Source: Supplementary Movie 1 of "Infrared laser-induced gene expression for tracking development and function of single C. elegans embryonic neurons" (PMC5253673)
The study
The authors use an infrared laser to warm one cell in a living C. elegans embryo, switching on heat-shock-driven genes in that cell and its descendants, so that a few cells can be followed without cell-specific promoters.

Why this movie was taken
It is part of the basic description of labelled cells in embryos not carrying guidance mutations. One precursor (ABplaapap) was heated for 5 min at about the 200-cell stage; its descendants include the neurons AWA, ASG, ASI and AIB. Top left: HS::myr-mCherry, a membrane-directed, heat-shock-driven reporter. Top right: unc-130::GFP, a nuclear marker in a subset of cells, used to find the target. Bottom left: merge (mCherry red, GFP green). Bottom right: transmitted light. Spinning-disc confocal stacks were taken every 5 min, with the embryo slightly compressed. The clock shows approximate hours:minutes after fertilization, set from the comma stage (07:10), and runs from 06:30 to 08:10. No scale bar is shown.

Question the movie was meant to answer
Which cells carry the label, and how do their shape and position change over this period?

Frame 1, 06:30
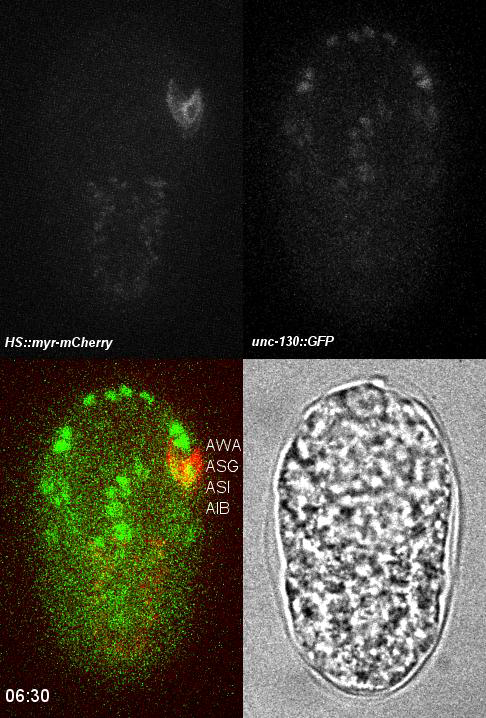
The system is the embryo's left-side amphid lineage, caught just before its neurons take shape. Infrared warming of ABplaapap triggered the heat-shock response in that one cell, and its daughters inherited the product. Myristoylation ties mCherry to membranes, so it should outline cell bodies and any processes. The descendants include three chemosensory neurons, AWA, ASG and ASI, and the interneuron AIB. In the mature animal the sensory neurons send dendrites to the nose and axons into the nerve ring, while AIB projects within the ring. UNC-130 is a forkhead factor known to help separate AWA and ASG fates; here its reporter mainly served to find the target. The movie asks how these cells move and change shape without guidance mutations.

At 06:30 the body is still a plump ovoid with no clear comma-stage bend, so elongation has not visibly begun. The labelled descendants form one compact group at the side of the future head, just behind a bright pair of UNC-130-positive nuclei. mCherry traces a cup with a brighter inner seam, probably where sister membranes meet, and one flank tapers toward the nose; no axon or dendrite is resolved. The faint paired rows of mCherry-channel puncta farther back are probably autofluorescent gut granules, marking the intestine rather than heated cells.

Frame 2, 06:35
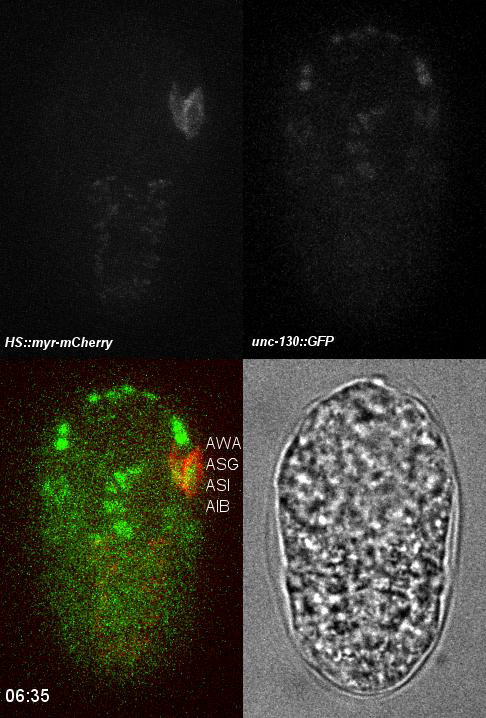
The labelled sisters are reshaping as a group while remaining in contact. The mCherry outline changes from a rounded cup to a slightly longer wedge, with two pointed flanks toward the nose and a tapered rear. The bright inner seam, earlier a short fork, now runs more along the head-tail axis. This suggests that neighbouring cells are shifting or lengthening against each other, although the stack view cannot assign individual membranes to AWA, ASG, ASI or AIB.

The UNC-130-positive nuclei beside the group, and their counterparts on the unheated side, also line up more along that axis. Rearrangement on both sides points to general head morphogenesis rather than a response to heating. In other work, amphid dendrite tips gather and are carried forward by migrating epidermis; the pointed flanks could be early polarization toward that, but no dendrite or axon is resolved. The body still has no comma bend.

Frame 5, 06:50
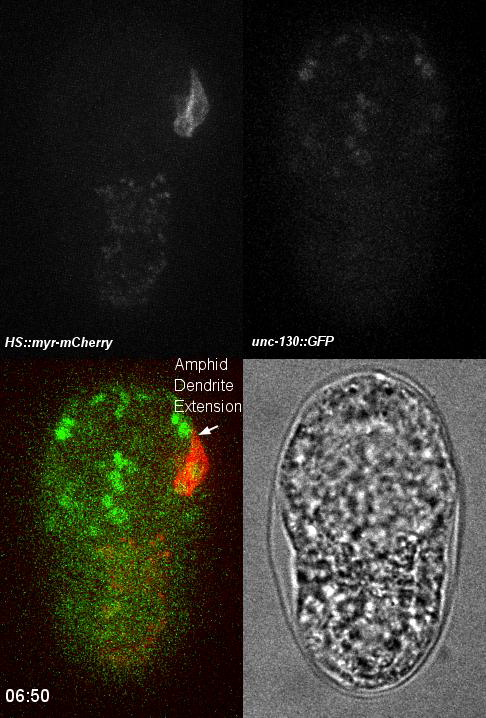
The labelled amphid neurons and precursors now act as a polarized bundle: their membranes are drawn into one tapered point toward the nose, which the authors mark as amphid dendrite extension. The two flanks of 06:35 give way to a single peak by 06:45, and this sharpens by 06:50. The rear of the group barely moves, so this is mainly forward lengthening rather than migration of whole cells, although a small rounded compartment now stands out at the rear, probably one cell body sorting away from the others. The tip is probably a shared front of the sensory members. In other work, amphid cells gather in a rosette whose centre is towed by migrating epidermis; AIB joins that rosette only transiently and makes no amphid dendrite (PMC6400498). That would fit this shape, but neither rosette nor epidermis is labelled here. Brighter mCherry probably combines continued reporter maturation with tighter membrane packing.

Meanwhile the trunk narrows behind the head on both sides and pulls away from the eggshell, suggesting early elongation driven by epidermal contraction. The midline UNC-130-positive nuclei line up into a narrower row, another sign of head-wide rearrangement. No axon is resolved.

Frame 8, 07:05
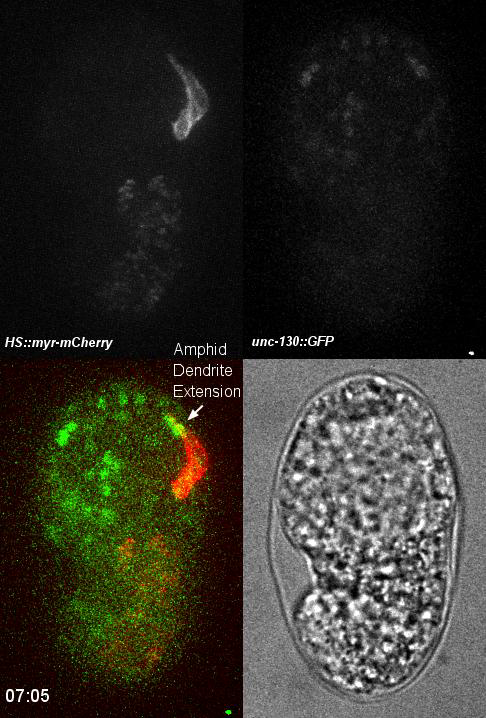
The amphid bundle keeps extending forward: its front has thinned from a broad point into a narrow shared process that reaches farther toward the nose, while the cell bodies stay almost in place. The tip advances quickly up to 07:00 and hardly at all in the next five minutes. It also curves along the flank of the head, so the labelled group becomes a crescent, partly because the embryo is turning. A fixed rear and moving tip fit either towing by migrating epidermis, as described in other embryos (PMC6400498), or active growth; this movie cannot separate them. The tip now overlaps the lateral UNC-130-positive nuclei in projection, which need not mean shared identity. Those nuclei form an elongated streak on both sides of the head, again suggesting normal bilateral morphogenesis.

The two-sided trunk narrowing seen at 06:50 has become a deep, one-sided cleft, the onset of the comma bend. The midline UNC-130-positive row shifts toward the cleft side while the gut granules shift away from it, so the embryo is bending and also rolling about its long axis, bringing its ventral side into profile. Epidermal contraction has probably begun to elongate the trunk. No axon is resolved.

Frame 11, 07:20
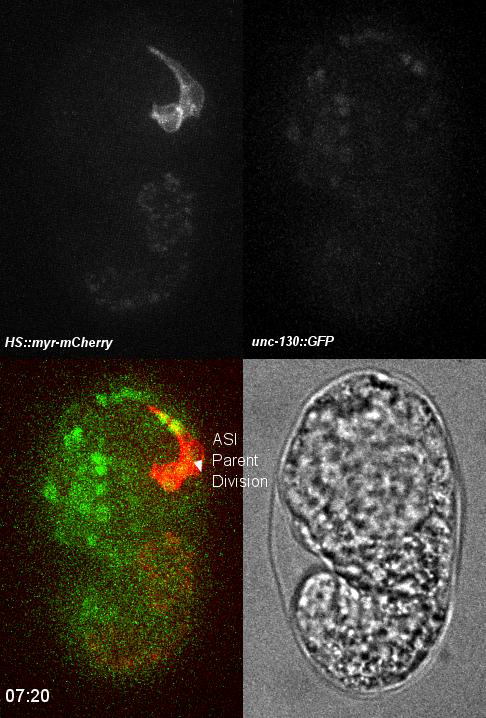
The labelled cell bodies are now rearranging and beginning to reach ventrally while the shared dendrite process thins. The authors mark the division of the ASI parent on the outer flank at 07:20, but the outline there is still a single broad lobe with a few bright internal spots, so any division is at an early stage and two daughters are not resolved. In the known lineage, one daughter becomes ASI and the other dies; no death is visible here. The cell-body end of the group, narrow at 07:05, broadens by 07:15, and at 07:20 it shows a separate rounded compartment on the ventral side with bright borders and a blunt ventral bulge. This compartment lies away from the marked cell and is probably a neighbour. The bulge reaches farther from the group at each step, so it is more than a displaced body and could be an early process, but I would not yet call it an axon.

The dendrite tip gains only a little ground toward the nose, mostly by 07:10, and curves farther round the head. Much of that curving is rolling: UNC-130-positive nuclei on the heated and unheated sides and in the midline row all shift in the same direction by 07:20. The trunk folds past the comma stage, with gut granules following the bend.

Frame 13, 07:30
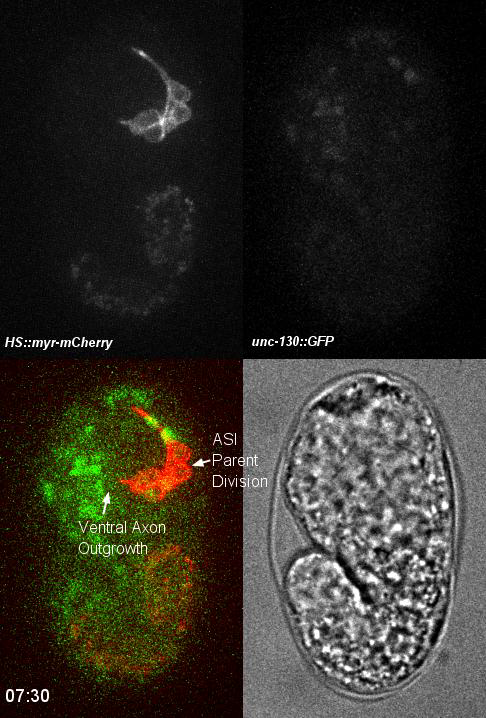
The labelled neurons are becoming polarized at both ends: their dendrites still reach toward the nose while a new process grows ventrally. The blunt bulge of 07:20 sharpens at 07:25 and becomes a tapered point by 07:30, which the authors mark as ventral axon outgrowth. Its distance from the cell bodies grows over both steps, so it is truly lengthening and not only carried ventrally as the embryo rolls. Its owner is unresolved. In other work, amphid axons grow ventrally before entering the nerve ring, with UNC-6/netrin as one ventral cue; guidance is not tested here.

On the outer flank, where the authors mark the ASI parent, the division becomes visible. The broad outline is a single rounded cell with a bright border at 07:25, as expected of a cell rounding up to divide, and by 07:30 it is replaced by two rounded membrane-bound lobes separated by a notch, fitting completed cytokinesis. Neither lobe visibly shrinks or dies yet.

The shared dendrite thins and keeps a bright tip, perhaps where endings converge. The tip scarcely advances toward the nose in these ten minutes; the small gain in length comes from cell bodies shifting rearward. The ventral body fold also deepens as elongation continues.

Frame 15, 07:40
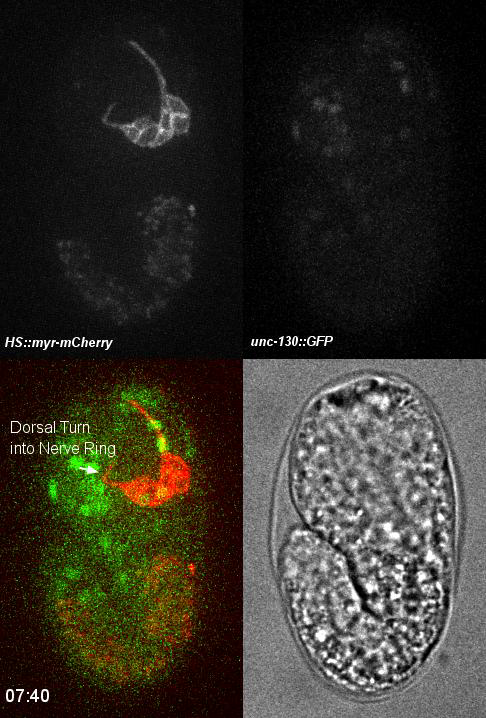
The lead labelled axon has finished its ventral run and is turning into the nerve ring. The tapered point of 07:30 has become a thin process already curling at its end by 07:35. At 07:40 it makes a sharp hook, which the authors mark as the dorsal turn. In projection the new segment heads mainly toward the nose, so its dorsal component may lie partly in depth. Turning within about 10 min suggests that the growth cone switches to new local cues. In other work, glia and early sublateral axons form a ring primordium and then direct the entry of followers (PMC5874040); none is labelled here. The owner (AIB or a sensory sister) remains unresolved.

The cell bodies pack into a rounder cluster with several sharp internal borders. On the outer flank the notch smooths over by 07:35, but two compartments remain, one behind the other, with a bright border between them at 07:35 and 07:40. They are the likely daughters of the ASI parent, now pressed together; the rear one is small and rounded at 07:35. Neither has detached, so their fates cannot yet be read. The dendrite bundle is thinner and slightly longer, its tip again moving toward the nose as the cell bodies shift rearward, and its bright tip has faded. Meanwhile the tail advances along the ventral side toward the head, as elongation continues.

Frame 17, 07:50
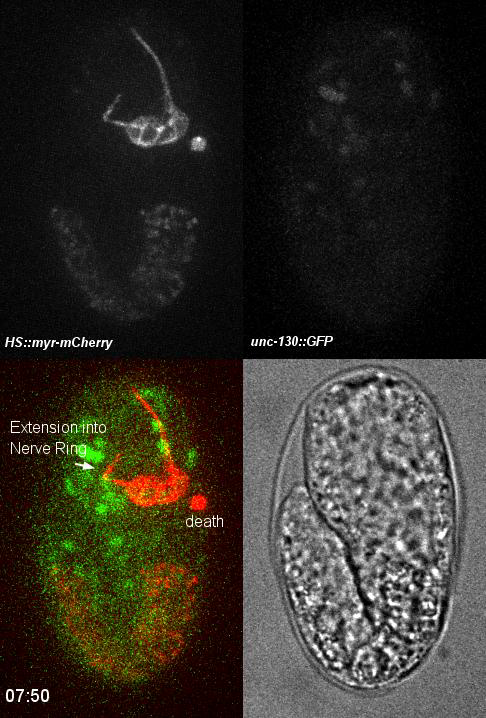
One labelled cell is dying while its surviving relatives keep building their processes. By 07:45 a small, bright body has separated from the outer rear of the cluster, and the authors mark it as a death. At first slightly angular and close to the group, it becomes a compact sphere standing clear of it by 07:50, and its projected area falls by about a quarter. It lies just behind the place where the rear of the two outer compartments sat at 07:40, is similar in size to that compartment, and only the front one remains in the cluster. The likeliest identity is therefore ASI's sister, detached about 15 min after two daughters were first distinct, although five-minute sampling does not follow the detachment itself. In other work, the CED-3 caspase drives such programmed deaths and neighbours engulf the corpse. Its filled-in mCherry probably reflects shrunken, crowded membrane; engulfment is not visible.

The lead axon keeps its sharp corner while the segment beyond lengthens slightly, supporting growth into the nerve ring rather than a transient hook. The dendrite bundle also lengthens and straightens, and now both ends contribute: the tip moves toward the nose while the cell bodies shift rearward. The tail advances farther along the ventral side as elongation continues.

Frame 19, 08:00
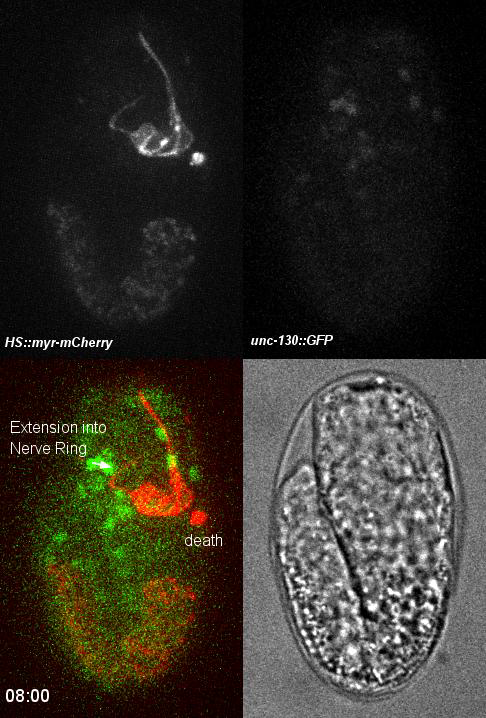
The lead axon is now growing dorsally within the nerve ring. The segment beyond its turn lengthens by about half, nearly all of it by 07:55, and then holds its length in projection to 08:00. It now bows back toward the dendrite side, while the corner itself stays sharp and bright. This shows the dorsal course that was mostly hidden at 07:40, although a change in the embryo's roll could also bring hidden length into view. The axon probably follows ring axons already in place, none labelled here; in a companion movie of this study, a SAAV axon is growing into the ring by about 06:35 and the amphid neuron AWC turns dorsally at about 07:00. The faint, thin distal part and unresolved owner mean a single axon cannot be told from a small bundle.

The dendrite bundle lengthens modestly, now mainly at its rear: its tip stays near the nose while the cell bodies drift rearward. This fits the second step of amphid dendrite growth known from other embryos, in which towing by epidermis is over and cell bodies moving back stretch dendrites anchored at the nose (PMC6400498); anchoring is not tested here.

The dying cell becomes brighter but changes little in size, and remains beside the cluster with no sign of clearance. A bright spot also strengthens inside the cluster, perhaps stacked membranes or engulfed debris; it is not evidence of a second death. The tail keeps advancing toward the head.

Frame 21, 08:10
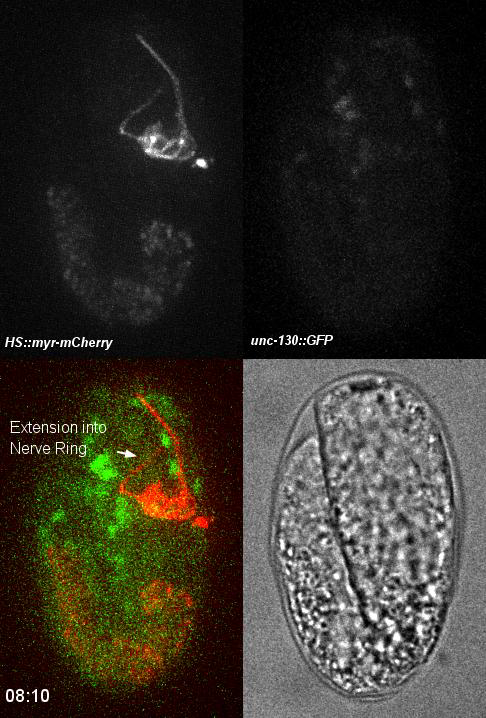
The nerve-ring axon keeps growing dorsally while the corpse enters a more compact stage. The segment beyond the axon's turn lengthens at each step, by about 40% since 08:00, and the remaining gap to the dendrite bundle in projection roughly halves, though they need not touch. The segment has also straightened. Its corner and the ventral edge of the cluster shift dorsally together, as do the ventral UNC-130-positive nuclei, so the embryo is probably rolling back or the head is reshaping. That movement could change the apparent length, but steady lengthening beyond the corner still favours growth. The owner is unresolved.

The dendrite tip stays near the nose and the rear of the cluster has almost stopped drifting back, so the bundle gains little length. It bends at mid-length, which fits an anchored ending in a head that is changing shape or orientation.

The dying cell, still a sphere at 08:05, loses more than a quarter of its projected area since 08:00 and is elongated beside the cluster by 08:10; it stays intensely bright. Further collapse, early fragmentation or squeezing by an unlabelled engulfing neighbour could explain this; clearance is not seen. The tail still advances along the ventral side, so process growth continues alongside body elongation.

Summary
Infrared warming switched on membrane-bound mCherry in ABplaapap, and its descendants inherited the label, so one left-side amphid lineage could be followed as it became neurons. At 06:30 the cells formed a compact group with no resolved processes. By 06:50 they had polarized toward the nose, and by 07:05 a shared dendrite process had thinned and lengthened while the cell bodies barely moved. The authors mark the ASI parent's division from 07:20; a single rounded cell is seen there at 07:25 and two lobes at 07:30. A ventral axon tapered out by 07:30, turned at about 07:40, and extended dorsally in the nerve ring until 08:10. The two outer compartments stayed side by side to 07:40; by 07:45 one cell had separated from that place, and it rounded up by 07:50 and was still present, smaller and elongated, at 08:10. It is probably ASI's sister. Meanwhile the embryo rolled and passed from ovoid through comma stage to a deep fold, with the tail advancing along the ventral side. Dendrite extension, division, axon guidance, death and body elongation therefore overlap in time.

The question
The movie answers this partly. It clearly shows that the label stays in one coherent left-side group plus one dying cell, and how the group's shape changes: compact at 06:30, dendrite tip at 06:50, ventral axon at 07:30, ring entry and corpse at 07:50, longer ring axon at 08:10. The cell bodies stay clustered, spread toward the ventral side and drift rearward between about 07:25 and 08:00. Rolling, shown by the common shift of UNC-130-positive nuclei, accounts for part of the ventral displacement and of the dendrite's curve. Individual identities are not resolved. AWA, ASG, ASI and AIB come from the authors' labels and the known lineage, and the movie cannot assign the axon or each dendrite.

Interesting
First, the dendrite lengthens in phases: its tip advances fast until about 07:00, nearly pauses from 07:15 to 07:30, advances again to 07:50, and then holds near the nose while the cell bodies complete their rearward drift. The first and last phases match the known two-step growth, towing by epidermis and then stretch from an anchored ending (PMC6400498). Here the rearward drift begins before the tip stops, so the two steps seem to overlap. I am moderately confident, because rolling also shifts positions. Tracking tips, cell bodies and epidermis together in three dimensions, with and without DYF-7, would test this.

Second, four neurons are expected, yet only one axon path is resolved, about 40 min after dendrites begin. A pioneer may lead followers, or several axons may already be bundled. My confidence in any one explanation is low. Single-cell labelling and ablation of the leading cell would distinguish them.

Third, the corpse persists for at least 25 min, losing about half its projected area and becoming elongated by 08:10, while bright spots strengthen inside the cluster. Slow clearance or uptake of debris by sisters is possible, but membrane stacking could explain the spots; confidence is low. A phagosome marker, with *ced-1* and *ced-3* mutants, would test this.

